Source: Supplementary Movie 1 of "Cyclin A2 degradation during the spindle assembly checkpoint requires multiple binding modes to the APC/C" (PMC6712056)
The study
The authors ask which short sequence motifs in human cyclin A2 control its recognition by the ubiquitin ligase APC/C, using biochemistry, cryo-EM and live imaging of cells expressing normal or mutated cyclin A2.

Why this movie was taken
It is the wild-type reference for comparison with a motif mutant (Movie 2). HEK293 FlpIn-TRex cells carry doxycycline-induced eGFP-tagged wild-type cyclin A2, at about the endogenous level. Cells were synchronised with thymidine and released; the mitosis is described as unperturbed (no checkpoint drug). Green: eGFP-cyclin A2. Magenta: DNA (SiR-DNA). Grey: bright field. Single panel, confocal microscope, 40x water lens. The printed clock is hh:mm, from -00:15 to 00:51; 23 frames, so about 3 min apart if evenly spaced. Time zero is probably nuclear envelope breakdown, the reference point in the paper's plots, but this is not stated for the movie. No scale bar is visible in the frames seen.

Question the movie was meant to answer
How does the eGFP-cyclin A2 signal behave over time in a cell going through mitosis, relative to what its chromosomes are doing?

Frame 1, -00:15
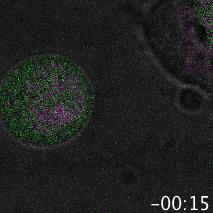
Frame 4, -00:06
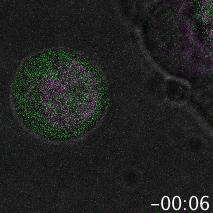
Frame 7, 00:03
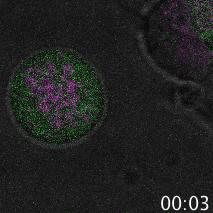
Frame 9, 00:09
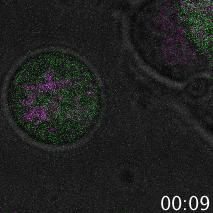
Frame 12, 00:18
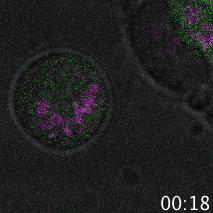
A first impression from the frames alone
Cyclin A2 concentrates over the chromatin just before the envelope opens, then mixes within one frame. Seen: eGFP is nearly even across nucleus and cytoplasm at -00:06. At 00:00 it is about one and a half times as strong over the chromatin (from the notes), and by 00:03 it is even again as the chromatin outline breaks into clumps. The cytoplasm looks weaker while the nucleus gains, which suggests transfer rather than new synthesis. Established: cyclin A2 shuttles, and cyclin B1 enters the nucleus in prophase. Inference: cyclin A2 may get its own late import burst that raises nuclear Cdk activity before breakdown. A purely nuclear-to-cytoplasmic ratio change from a tilted section is possible. The background does not mention this step, and it sets the baseline for measuring when destruction begins.

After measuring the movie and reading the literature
Cyclin A2 briefly enriched in nucleus before mixing
In four of five filmed human cells the cell-division protein cyclin A2 clearly became more concentrated over the nucleus than around it at about the time the nucleus breaks open, and evened out by the next three-minute frame (the fifth cell was within error); whether it is pumped in, crowds in passively, or partly reflects the optical section is untested.

The decisive tests cannot be run on these files: no envelope marker, no inert GFP, no full stacks, 3-minute sampling, one cell per movie. What follows separates what is seen from its cause.

Seen. In the main cell eGFP-cyclin A2 sits at a nuclear-to-cytoplasmic ratio of 1.2-1.4 for twelve minutes, jumps to about 1.9-2.1 at 00:00, and returns to 1.1-1.2 at 00:03, though another mask leaves 1.3-1.5. The DNA dye is steady across the step. The event is clear in 4 of 5 cells: both wild types, the cell without D2 and the cell without KEN, D1 and ABBA. The cell without all degrons also peaks at 00:00, but its interval, 0.97-1.34, includes one. So these two sets of degrons are each dispensable in one cell; a requirement for any degron at all is untested. The single-channel still of the second wild-type cell shows the same nuclear patch. The first reader's event is real, larger than stated, from a less even start.

Cause, untested. Import is my favoured reading, at about 45%. The main cell gains in the nucleus what it loses outside at constant total, and in Movie 3 the excess starts while the chromatin outline is closed. But that matched transfer holds in only 1 of 5 cells. In Movies 4 and 5 the cytoplasm does not lose, and section signal rises at the step in Movies 2 to 5, which admits section effects or some added protein. Passive crowding into an organelle-free nuclear volume, shown for tetrameric GFP in worm oocytes, is close behind at about 35%. A sharp drop after the peak in every cell speaks against it; lingering excess between chromosomes in the main cell and at frame 9 of Movie 2 speaks for it. The 00:00 frame is the authors' own NEBD. Higher nuclear Cdk activity has no evidence here.

In the paper. Fig. 1, Supplementary Fig. 3 and Methods were viewed; Figs 2-7 were not opened as images. No compartment ratio was found. The authors measure in a circle inside the cell and normalise to NEBD. A central circle exaggerates the rise to 00:00 in 3 of 5 movies, so relocalisation may colour the plotted peak; this is possible, not shown.

Known. Cyclin B1 entry in prophase is the nearest result opened; cyclin A2 is reported leaving the nucleus at S/G2. Older cyclin A imaging papers could not be opened. What remains new is a brief cyclin A2 excess, reproducible in a small sample: a new case of a known kind. Free or tetrameric GFP with a pore marker, every 20 seconds, would decide.

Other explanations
1) Volume exclusion at early permeabilisation (about 35%). For: PMC11222656 reports tetrameric GFP and tubulin concentrating in the nuclear volume at breakdown in worm oocytes, and quotes 1.6-2-fold for tubulin in embryos; excess between chromosomes persists in main at 1.29-1.49 for frames 7-11, and in Movie 2 returns to 1.33 (hull) and 1.49 (gaps) at frame 9. Against: in all five cells the ratio drops sharply one frame after its peak; the undegraded Delta-all cell is mostly 0.75-1.1 later (hull), although its gap values reach 1.34-1.36 in frames 12-14 and Movie 4 has one 1.60 at frame 15.
2) Section or rotation effect (about 15%). For: section totals rise in Movies 2-4 and nuclear gain without cytoplasmic loss in Movies 4-5. Against: same event time in five cells, and in main nuclear area is alike (3788, 3856 px) while ratio goes 1.33 to 2.11.
3) Crosstalk or colour mixing (<5%): red is steady in main and the single-channel still of Movie 3's cell shows the excess.
4) New synthesis: excluded as the sole cause in main (flat total), not excluded elsewhere, since it does not by itself explain the reversal.
5) Chromatin binding: unlikely, green lies between chromosomes (biased mask).

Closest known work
Nearest opened: PMC13434721 (passages), cyclin B1 entering the nucleus in prophase before permeabilisation; same kind of event, other cyclin, and it suggests studying the dynamics of such regulators. PMC7812317 (passages): cyclin A2 becoming cytoplasmic at S/G2, with mitotic frames every 20 min, too slow for this step. PMC11222656 (passages): passive concentration of tubulin and tetrameric GFP at breakdown in worm oocytes; same appearance, other mechanism. PMC7265243 (passages): cyclin A needed for mitotic entry; no such step in the passages. Abstract/opening only: PMC4899731, PMC8823707. Tried and unavailable: Furuno 1999 PMC2174228, Gong 2007 PMC1830184, and the ids tried for Gavet and Pines 2010 and den Elzen and Pines 2001; these are where an earlier description would most likely be. What is left as new: the brief cyclin A2 excess at 3-min resolution, clear in 4 of 5 cells.

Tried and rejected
Late-frame territory ratios are noisy once GFP fades. Bright-field-corrected ratios fail in Movie 5 (one negative value) and raw ratios there scatter, e.g. 1.24 at frame 2. Between-chromosome masks favour green pixels, used only for trends. Duplicated frames and crosstalk rejected. Withdrawn after the check: that all degrons are dispensable (the Delta-all cell is within error), and that all five cells show transfer at constant total (only main does). Ten searches returned no title or opening reporting a cyclin A2 import burst.

